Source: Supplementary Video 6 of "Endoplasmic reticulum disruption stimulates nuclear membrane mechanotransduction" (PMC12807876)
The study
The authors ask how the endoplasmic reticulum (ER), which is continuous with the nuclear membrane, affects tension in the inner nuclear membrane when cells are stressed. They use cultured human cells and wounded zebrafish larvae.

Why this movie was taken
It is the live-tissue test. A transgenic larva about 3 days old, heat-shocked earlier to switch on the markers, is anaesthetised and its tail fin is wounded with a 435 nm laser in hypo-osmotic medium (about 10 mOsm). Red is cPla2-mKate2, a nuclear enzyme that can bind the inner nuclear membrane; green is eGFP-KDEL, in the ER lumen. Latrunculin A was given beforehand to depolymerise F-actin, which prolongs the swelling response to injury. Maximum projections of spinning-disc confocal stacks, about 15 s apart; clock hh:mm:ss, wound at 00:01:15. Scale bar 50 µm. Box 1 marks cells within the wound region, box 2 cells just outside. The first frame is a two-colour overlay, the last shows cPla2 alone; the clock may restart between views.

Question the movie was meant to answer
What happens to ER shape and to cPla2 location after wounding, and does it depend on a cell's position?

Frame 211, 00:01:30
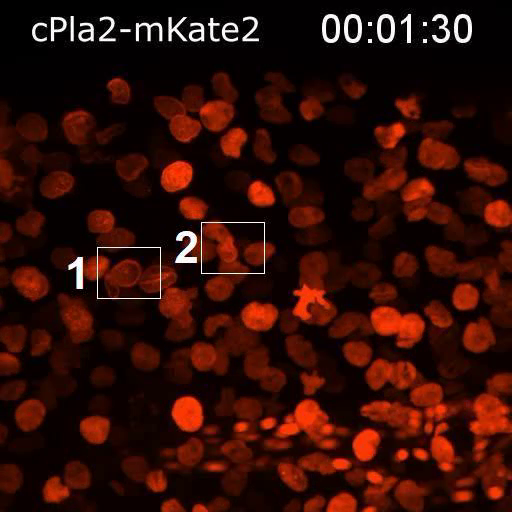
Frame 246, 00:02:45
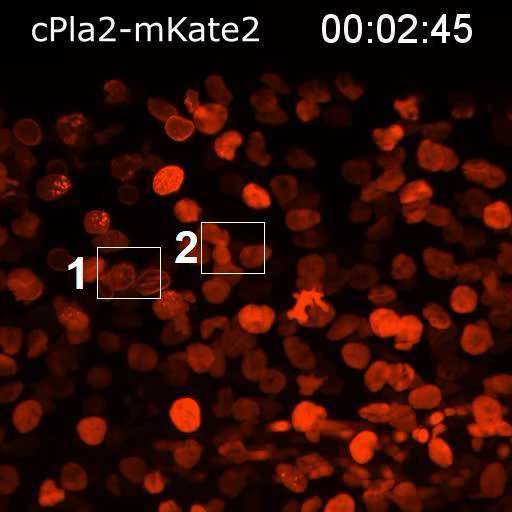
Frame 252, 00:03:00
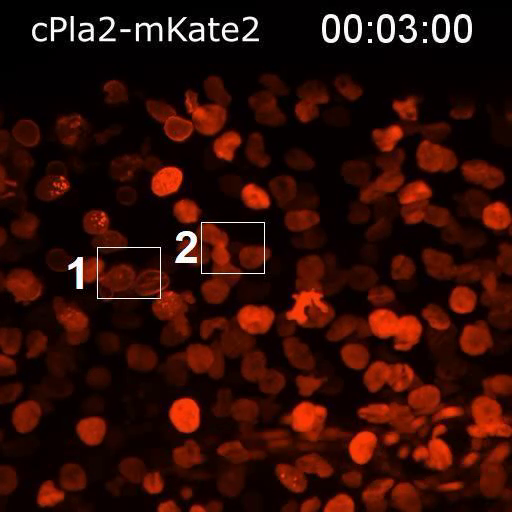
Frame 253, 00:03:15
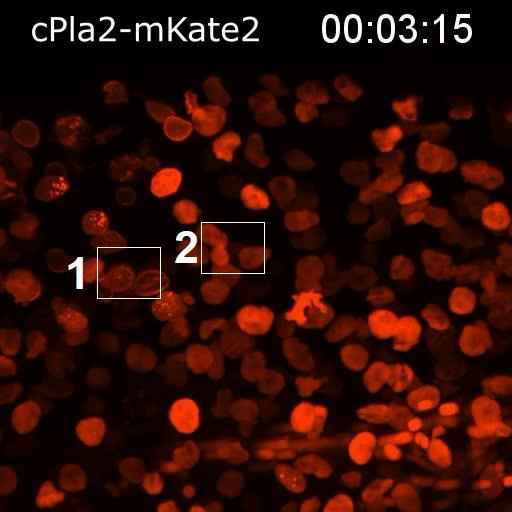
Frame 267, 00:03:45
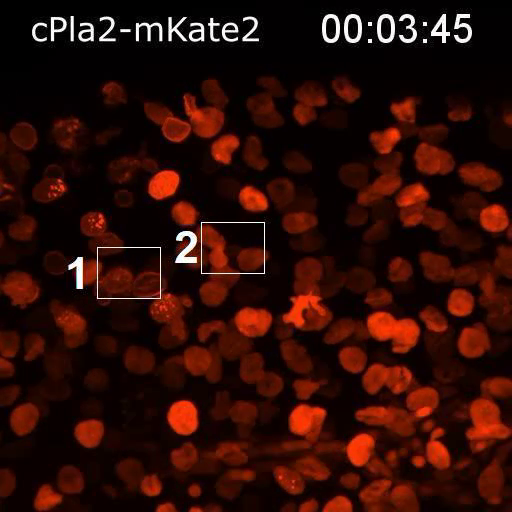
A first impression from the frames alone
CPla2 changes from rims to discrete intranuclear clusters about 45-60 s after the first binding. Frames: rims come first (01:15-01:30); bright cPla2 spots become clearest from about 02:15 and then keep their nucleus and rough pattern to 03:45. KDEL bodies coarsen over the same interval, and KDEL puncta overlie at least one spotted nucleus. Inference: there may be a second stage in which membrane-bound enzyme collects on envelope folds, on intranuclear ER tubes or in aggregates, as peripheral ER vesicles fuse. The background describes membrane binding but not this conversion.

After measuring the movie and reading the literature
Some wound-edge nuclei gather cPla2 into spots
In one wounded larva, three examined nuclei near the wound gathered the enzyme cPla2 into spots without any measurable rim first and only two of nine showed a rim and then spots, so a general rim-to-spot conversion is not supported.

After the fin is wounded, cPla2 in nearby nuclei moves from the nucleoplasm to the inner nuclear membrane. The first reader proposed that these rims then turn into spots. The spots exist; the conversion, as a rule, does not hold.

I followed nine hand-picked nuclei in and around the wound. Three (A, B, E) formed spots with no measurable rim. Two (C, G) had a rim before the spot index rose, and G's rim kept growing. In two (F, box 1) both appeared together; one had only a rim, one neither. A 20% rim would have been detected, a 10% rim would not. Over 14 automatically outlined near nuclei the two scores barely correlate (r=0.23). Box 1's dot is visible with its rim at 01:15 in the published figure.

In A and B the spots rise from about 105-135 s, keep their pattern and are not saturated. At 180 s, 6 of 14 near nuclei and 5 of 68 far ones exceed 0.3, but 2 of 17 near nuclei did so before wounding. Nucleoplasm is depleted in A but not in B.

What they are is untested. Late in the movie the spots coincide with KDEL in A and B, and near nuclei as a group shift to positive cPla2/KDEL correlation, unlike far ones. In single-plane cultured cells (Movie 1), cPla2 detail is raised near four KDEL dots that lay inside the nuclei before shock, yet the same test is already mildly positive before shock, so this is only suggestive. I favour binding to folded or intranuclear inner membrane at about 0.45. Against it, A, B and E lack rims, and in B cPla2 spots precede KDEL. Aggregation or chromatin condensation in dying cells remains a serious rival at about 0.3. Single planes, an inner-membrane marker, a chromatin marker, free mKate2 and a non-binding cPla2 are the missing tests; none can be run on this movie.

The source paper shows rims and ER vesiculation and stops its fish panel at 01:30. I found no mention of late spots in the passages searched or the peer review. Its preprint says fragmentation came with stable translocation in many but not all cases. What remains new is narrow: a late spotted pattern in a few nuclei of one larva, in three of nine examined without a measurable rim. I treat it as a new case of known membrane binding at most.

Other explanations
1. Aggregation, or chromatin condensation squeezing cPla2 into clumps, in dying cells (about 0.3). For: no measurable rim in A, B, E; nucleoplasm depleted in A; cPla2 before KDEL in B. Against: a luminal ER marker comes to coincide; nucleoplasm not depleted in B. Needs a chromatin marker or free mKate2; not run.

2. Literal conversion of rim enzyme to clusters (about 0.08). For: C and G, 2 of 9. Against: A, B, E have no rim; G keeps strengthening its rim (to 1.24) instead of losing it; F and box 1 show both at once; L keeps a rim without spots; r=0.23. A 10% rim would escape the test.

3. Projection overlap with ER vesicles, debris or a wrinkled top surface (about 0.14). For: maximum projection; A shrinks (684 to 487, later 540 px). Against: B enlarges (443 to 603 px), and summed nuclear cPla2 changes modestly.

4. Bleed-through or denoising as the cause of the spots (about 0.03). Fixed bleed-through could at most explain the KDEL overlap; the changing slope in B argues against it, but A has a nearly constant slope (0.21-0.34), so A alone cannot exclude it. Denoising may sharpen spots; raw data are not available.

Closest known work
Nearest: PMC12807876 (source, opened): same movie, cPla2 binding to the inner nuclear membrane at the wound margin. Left as new: only the later, spotted pattern in a few nuclei, and that 3 of 9 examined nuclei reached it without a measurable rim.
PMC11661296 (preprint of it, opened by keyword): ER fragmentation went with stable translocation 'in many but not all cases', compatible with A, B and E; no spots in passages read.
PMC12916771 (opened by keyword): reversible cPla2 nuclear-membrane binding in macrophages of wounded fish; no spots in passages read.
PMC9243388 (review, opened by keyword): nuclear membrane and ER lumen extend into nuclei; no cPLA2 wound case in passages returned.
PMC13530154 (abstract only): amphipathic helices on the inner nuclear membrane.
Searches cover open PMC titles and abstracts only.

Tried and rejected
Saturation in A and B: excluded. Repeated frames: collapsed to 15 time points. Far nuclei as control: flat. Rim measure: checked with synthetic rims, sensitive to about 20%, not 10%; its A values at 135-180 s (0.67-0.76) are themselves depressed by central spots. Distant nucleus near (291,480): looks spotted but not scorable because of blood cells. Peak counting: uninformative, many far nuclei have two or more peaks. First Movie 1 mask failed, redone; my earlier by-eye matching of all four dots was replaced by the chance test, which is weaker because it is partly positive before shock. Fixed-circle controls in a check drifted onto labels or off nuclei and were dropped. The 9 nuclei were hand-picked, so their fractions are not population estimates; thresholds are mine.

